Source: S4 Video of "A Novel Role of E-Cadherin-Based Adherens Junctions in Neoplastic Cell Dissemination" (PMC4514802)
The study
The authors seed transformed rat liver epithelial cells sparsely onto a confluent monolayer of non-transformed epithelial cells of the same origin (IAR-2), in glass-bottom dishes, and use live confocal imaging to study how the two cell types interact.

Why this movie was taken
To follow E-cadherin, a cell-cell adhesion protein, in a living transformed cell on the monolayer. The transformed cell is of the IAR-6-1 line (transformed with dimethylnitrosamine; it has its own E-cadherin and no N-cadherin) and stably expresses GFP-E-cadherin (green). The IAR-2 cells stably express the red fluorescent protein mKate2 (red), which marks the cells themselves and not their junctions. Single panel, seen from above: green is an overlay of all three slices of a confocal Z-stack, red is the top slice only. The printed clock runs from 00:00 to 53:15 over 72 frames, which fits minutes:seconds at about 45 s per frame. No scale bar in the frames.

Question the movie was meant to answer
Where is E-cadherin found in a transformed cell lying on normal epithelial cells, and does its distribution change over time?

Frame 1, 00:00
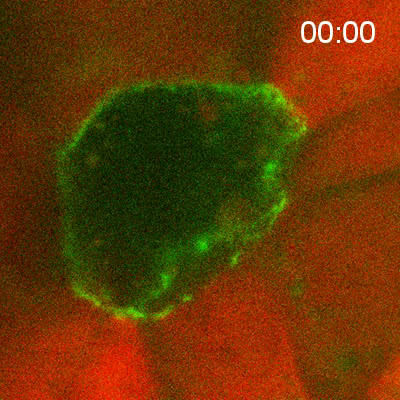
E-cadherin is a transmembrane adhesion protein that binds E-cadherin on the neighbouring cell in trans and connects through catenins to actin. In normal epithelia this builds stable adherens junctions, which are nonetheless renewed by endocytosis and recycling. Here a transformed IAR-6-1 cell carrying GFP-E-cadherin meets mKate2-filled IAR-2 cells, which are known to make E-cadherin of their own, so mixed junctions are possible in principle. The movie probes whether such contacts form and how long they last. Only the transformed cell's tagged E-cadherin is visible; the IAR-2 partner protein is not.

At the start, the transformed cell has concentrated E-cadherin at its periphery, where it borders several IAR-2 cells. The rim is nearly continuous but uneven: it is stronger at an outer corner and at the base, both close to where boundaries between IAR-2 cells reach it, and broken into short segments along one flank. Inside that flank lie bright spots, which could be endocytic or recycling vesicles, or clusters on membrane folds or the underside, since the GFP overlay merges three depths. mKate2 is largely absent within the outline in the top slice, so the cell probably sits among its neighbours at that level, though one view cannot establish how deeply it has inserted.

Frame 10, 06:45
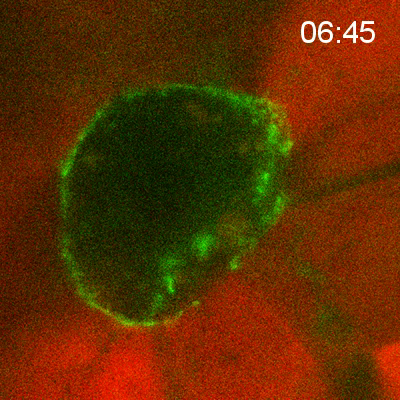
The transformed cell pulls in its outer corner and rounds up, while E-cadherin is rearranged mainly along the flank facing the IAR-2 boundaries. The tip draws back from the first frames and has made most of its retreat by 03:00; the rim just above it sinks between 03:00 and 04:30. The neighbouring IAR-2 cytoplasm fills the vacated space and the IAR-2 boundary still meets the tip, so the cells apparently stay in contact. Cortical actomyosin tension probably drives the rounding, although pushing by the neighbours would look similar.

As the corner retreats, E-cadherin there changes from a narrow edge to a broader, patchy zone, with a new bright cluster behind it by 04:30. With the older spots, it forms a broken inner row along the flank. Those older spots keep roughly their places for minutes, which argues against rapidly moving vesicles and favours clusters on a sloping or underlying contact; slow endosomes remain possible. The opposite margin keeps a thin, nearly continuous E-cadherin rim, so remodelling differs between sides of the same cell.

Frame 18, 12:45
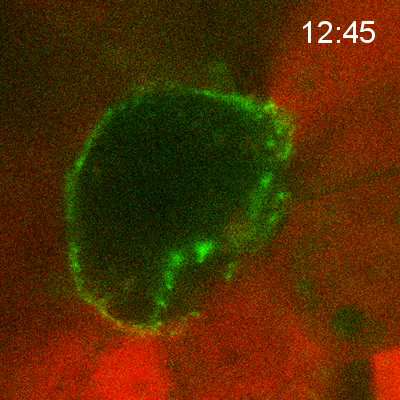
The transformed cell largely keeps its rounded shape while it reorganises E-cadherin along the flank facing the IAR-2 boundaries. Near the base, separate inner clusters join by about 09:00 into a beaded band that reaches the basal rim and persists to 12:45; the brightest cluster barely moves. This persistence and alignment strengthen the case for E-cadherin clusters on a sloping or underlying contact over endosomes. Trans-binding and actin anchorage could hold them there, but the partner protein is unseen. The outer flank stays fragmented, and the retracted corner now carries several small puncta, suggesting that clusters there split or exchange while those below coalesce.

On the opposite side, a small corner smooths and the margin shifts slightly inward. Its thin E-cadherin rim moves with it, next to IAR-2 cytoplasm with no visible gap, consistent with maintained adhesion. Beyond the upper rim, a faint GFP-E-cadherin patch becomes clearer by 09:00 and persists, probably a bleb or thin protrusion at another depth.

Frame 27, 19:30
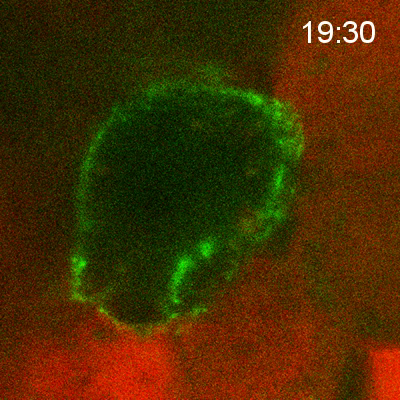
The transformed cell shifts its upper body toward the IAR-2 flank while its lower part stays largely in place, and E-cadherin becomes concentrated at the sites that hold. The opposite margin draws inward, but its lower corner stays put and sharpens. E-cadherin there brightens by about 16:30 into a short, intense segment, as the rim above becomes dimmer and more diffuse. This suggests a tethered contact: tension on a trans-bound cluster could recruit actin and more cadherin, although membrane bunching by the retracting edge could also brighten it.

On the IAR-2-facing side, the beaded band fuses into a smoother, brighter bar by 18:00, while the neighbouring bright cluster shrinks. E-cadherin may move between them, but the frames do not trace it. The bar's link to the basal rim weakens. Higher up, the two broken rows give way to one main row as the outer fragments fade, and the once-retracted corner bulges slightly into IAR-2 territory with a broad, mottled E-cadherin zone.

The neighbours rearrange too. The lower of the two dark IAR-2–IAR-2 boundaries that reach this flank fades to a trace, as if those cells close up or overlap there, while the boundary at the outer corner remains.

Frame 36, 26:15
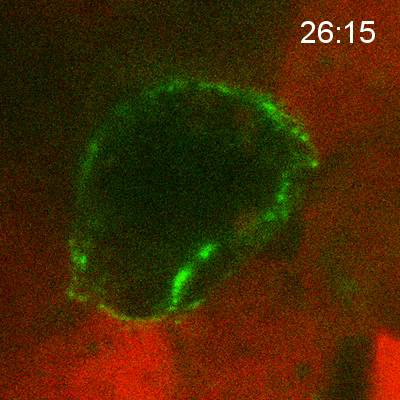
The transformed cell rebuilds its outer corner against the IAR-2 cells while E-cadherin strengthens at one contact and disperses at another. The mottled bulge holds until about 21:00-22:00, then by 24:00 sharpens into a point on the one IAR-2–IAR-2 boundary still visible there. E-cadherin puncta line up along its upper edge to the tip and stay there. Trans-binding may align the clusters while tension along the IAR-2 junction draws the corner out, although active protrusion could do the same.

Between corner and bar, an mKate2-poor wedge enlarges between the flank and two IAR-2 cells, with mKate2 there falling to about half its earlier share of the neighbour's signal by 26:15. The neighbours have parted or thinned at this level, and little E-cadherin borders the wedge.

Below, the inner bar brightens, nearly joins the neighbouring cluster and regains its link to the basal rim, so its earlier weakening was temporary. Capture of diffusing cadherin or merging of clusters could explain this.

The opposite lower corner keeps its place, but its intense segment breaks into dimmer puncta and the rim above becomes faint. Bleaching alone cannot explain this while the bar brightens. The proposed reinforcement there was therefore short-lived, and adhesion may persist with less clustered E-cadherin.

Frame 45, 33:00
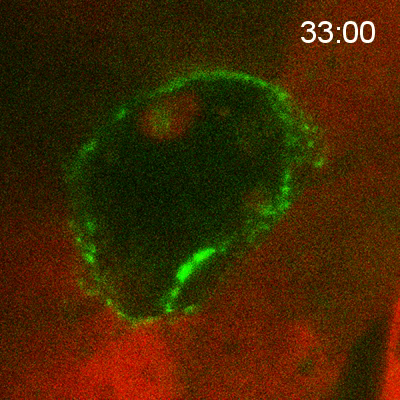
The transformed cell consolidates its E-cadherin into one strong inner contact while it keeps extending its outer corner and loosens its grip at the opposite one. The bar and its neighbouring cluster fuse by about 28:30-30:00 into a continuous arc that stays anchored near the basal rim, as expected if trans-bound clusters coalesce on shared actin. An IAR-2 neighbour meanwhile advances a rounded front and fills the dark wedge beside the flank between 28:30 and 30:00, probably extending their contact.

The outer corner advances along the IAR-2 boundary with its tip cluster, while a second E-cadherin line forms behind the edge puncta. The corner is probably spreading as a thin sloping lamella over or against the neighbours, with E-cadherin at more than one depth. The opposite lower corner blunts as its puncta shift inward, so that tether is yielding. The upper rim becomes brighter and more continuous.

At 28:30 a rounded mKate2-positive body with some GFP signal appears, within one frame interval, inside the upper outline. It shifts away from the IAR-2-facing flank until about 30:00, then lengthens. Its sudden arrival suggests that it moved into the top slice from another depth. It could be an IAR-2 protrusion indenting the cell or engulfed IAR-2 material; a single mKate2 slice cannot decide.

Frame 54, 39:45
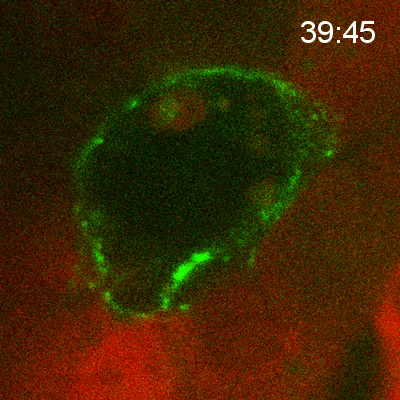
The transformed cell shifts its upper body toward the IAR-2 flank while its strongest E-cadherin contact stays put. The bar near the base barely moves as the outer corner advances and the opposite margin draws inward, so this contact could be acting as an anchor around which the cell shifts.

At the advancing corner, aligned E-cadherin puncta spread into a broader, fainter zone, leaving one lasting cluster at the tip. This supports a spreading, sloping contact. Between bar and corner, a short E-cadherin strand becomes clear by about 37:30 and persists, pointing into IAR-2 territory. It may be a retraction fibre held by trans-binding, or a small new contact.

On the opposite lower side, puncta form a more continuous inner segment as the outer traces fade, consistent with further yielding of that tether. The mKate2-positive body shifts the same way as the upper rim, which fits enclosed IAR-2 material, though an indenting protrusion remains possible.

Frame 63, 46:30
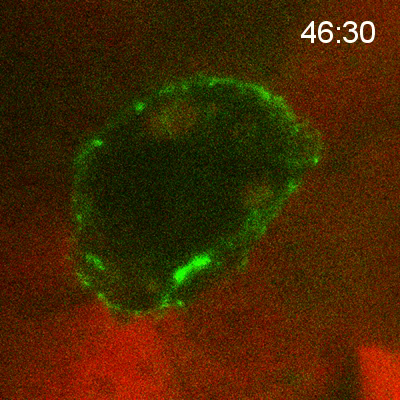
The transformed cell draws in its upper rim and outer corner, but its strongest E-cadherin contact stays put, which further supports the bar as an anchor. The bar's upper part keeps its place while its link to the basal rim thins and dims, so the stable core is probably surrounded by more readily exchanged cadherin. At the corner, the tip cluster retreats with the membrane yet still meets the IAR-2 boundary, as expected if a trans-bound contact travels with both cells.

At the opposite lower corner, E-cadherin puncta reappear along an outer line from about 43:30, while the inner segment shortens. The corner has re-extended or re-clustered cadherin, so my reading of a steadily yielding tether was too simple.

The short strand persists as the flank beside it straightens and nearly takes it in, favouring a small contact over a retraction fibre.

Farther away, a strongly mKate2-positive IAR-2 cell withdraws its tip, mostly before 43:30, and the dark area beside it narrows. The monolayer is moving too, so its tension may contribute to the transformed cell's reshaping.

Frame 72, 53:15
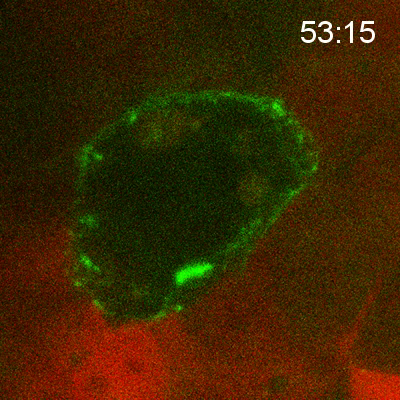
The transformed cell keeps contracting its upper body while its strongest E-cadherin contact compacts without being lost. The upper rim and outer corner draw further inward, mostly before 50:00, yet the bar's lower end stays nearly fixed. Its upper end tilts down, and the bar becomes about a tenth shorter, straighter and more uniform by 51:00-53:15. Cortical tension could be turning and condensing a trans-bound, actin-linked plaque. Only a faint trace now joins it to the basal rim, so the core does not need a strong link to persist.

Weaker contacts keep changing. At the opposite lower corner, the inner segment shifts slightly outward as the outer puncta dim. A new cluster gathers just above by about 49:30 and stays, suggesting local turnover or regrouping. The short strand fades and all but merges into the straightened flank, having lasted about 15 minutes.

Farther away, the bright IAR-2 cell withdraws its tip again, and a thin mKate2-positive fold or process appears by 52:30.

Over 53 minutes, E-cadherin remained mainly peripheral, but only the bar stayed stable after forming; most other clusters repeatedly rearranged.

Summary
E-cadherin can bind a partner on a neighbouring cell and couple to actin, so a transformed cell could adhere to normal epithelium, although the IAR-2 partner protein is unseen here. The IAR-6-1 cell stayed among its IAR-2 neighbours and kept E-cadherin mainly peripheral while its shape and contacts changed. At 00:00 it had an uneven rim with inner clusters along one flank. Its corner by an IAR-2–IAR-2 boundary retracted from the start, mostly by 03:00, sharpened again by 24:00–26:15, kept advancing to about 40:00, then drew back. The neighbours moved as well: a second IAR-2 boundary faded by about 21:00, and an mKate2-poor wedge beside the flank deepened until about 28:00 and was filled by 30:00. Cortical tension, protrusion or pull from the monolayer could each contribute.

Near the end bordering the brightest IAR-2 cell touching it, clusters formed a beaded band by 12:45, fused into a bar by 18:00, joined a neighbouring cluster by about 30:00 and condensed into a compact plaque by 53:15. The bar region's signal about doubled or more by 39:45. Trans-binding and actin anchorage probably stabilised it. On the opposite side, the continuous rim broke into puncta that brightened, dimmed and regrouped. The cell thus remodelled most E-cadherin sites while keeping one durable cluster.

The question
The transformed cell kept E-cadherin mostly at its periphery: a thin, uneven rim, puncta at corners and flanks, and bright clusters projected inside the outline. This distribution clearly changed. The inner clusters became a bar (00:00, 12:45, 26:15, 39:45, 53:15), the opposite rim fragmented (12:45 versus 26:15 and later), and corner puncta repeatedly rearranged.

This fits earlier work on cultures of each line alone, where IAR-6-1 cells made unstable, dot-like and radial E-cadherin junctions that grew, relocated or broke, whereas IAR-2 cells kept stable, continuous ones (PMC2779654).

The movie answers the question partly. It shows location and change clearly for this one cell, but merged depths cannot distinguish lateral contacts, underside contacts and slow vesicles. Without labelled IAR-2 E-cadherin, it cannot prove mixed junctions. It also offers no normal-cell junction for comparing stability and does not measure molecular turnover.

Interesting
1. The cell gathers scattered E-cadherin into one bar, which persists after its link to the rim thins to a faint trace. Throughout, it lies about a tenth or more of the cell's width inside the mKate2 edge of the top slice, so it is probably a maturing junction on a sloping or lower surface; in IAR-6-1 cells, radial junctions are known to grow from dots where cells overlap (PMC2779654). Coalescence is clear; its nature is uncertain. Labelled IAR-2 E-cadherin, finer Z-stacks, FRAP and actin or catenin markers would test this.

2. Rounded mKate2-positive bodies with some GFP signal lie within the cell's outline; the largest enters the top slice abruptly at 28:30 and one near the flank recurs in many frames. They could be engulfed neighbour material, indenting IAR-2 protrusions or autofluorescence. I am confident of the signal, not its origin. Unlabelled-neighbour controls, 3D imaging and lysosome markers would help.

3. The corner that retracts and rebuilds stays on one IAR-2–IAR-2 boundary, and it sharpens after the second boundary fades, so tension along the remaining junction may shape it and redistribute E-cadherin. This is tentative: active protrusion fits too. Cutting the IAR-2 junction by laser, or inhibiting myosin in one cell type, could separate these causes.

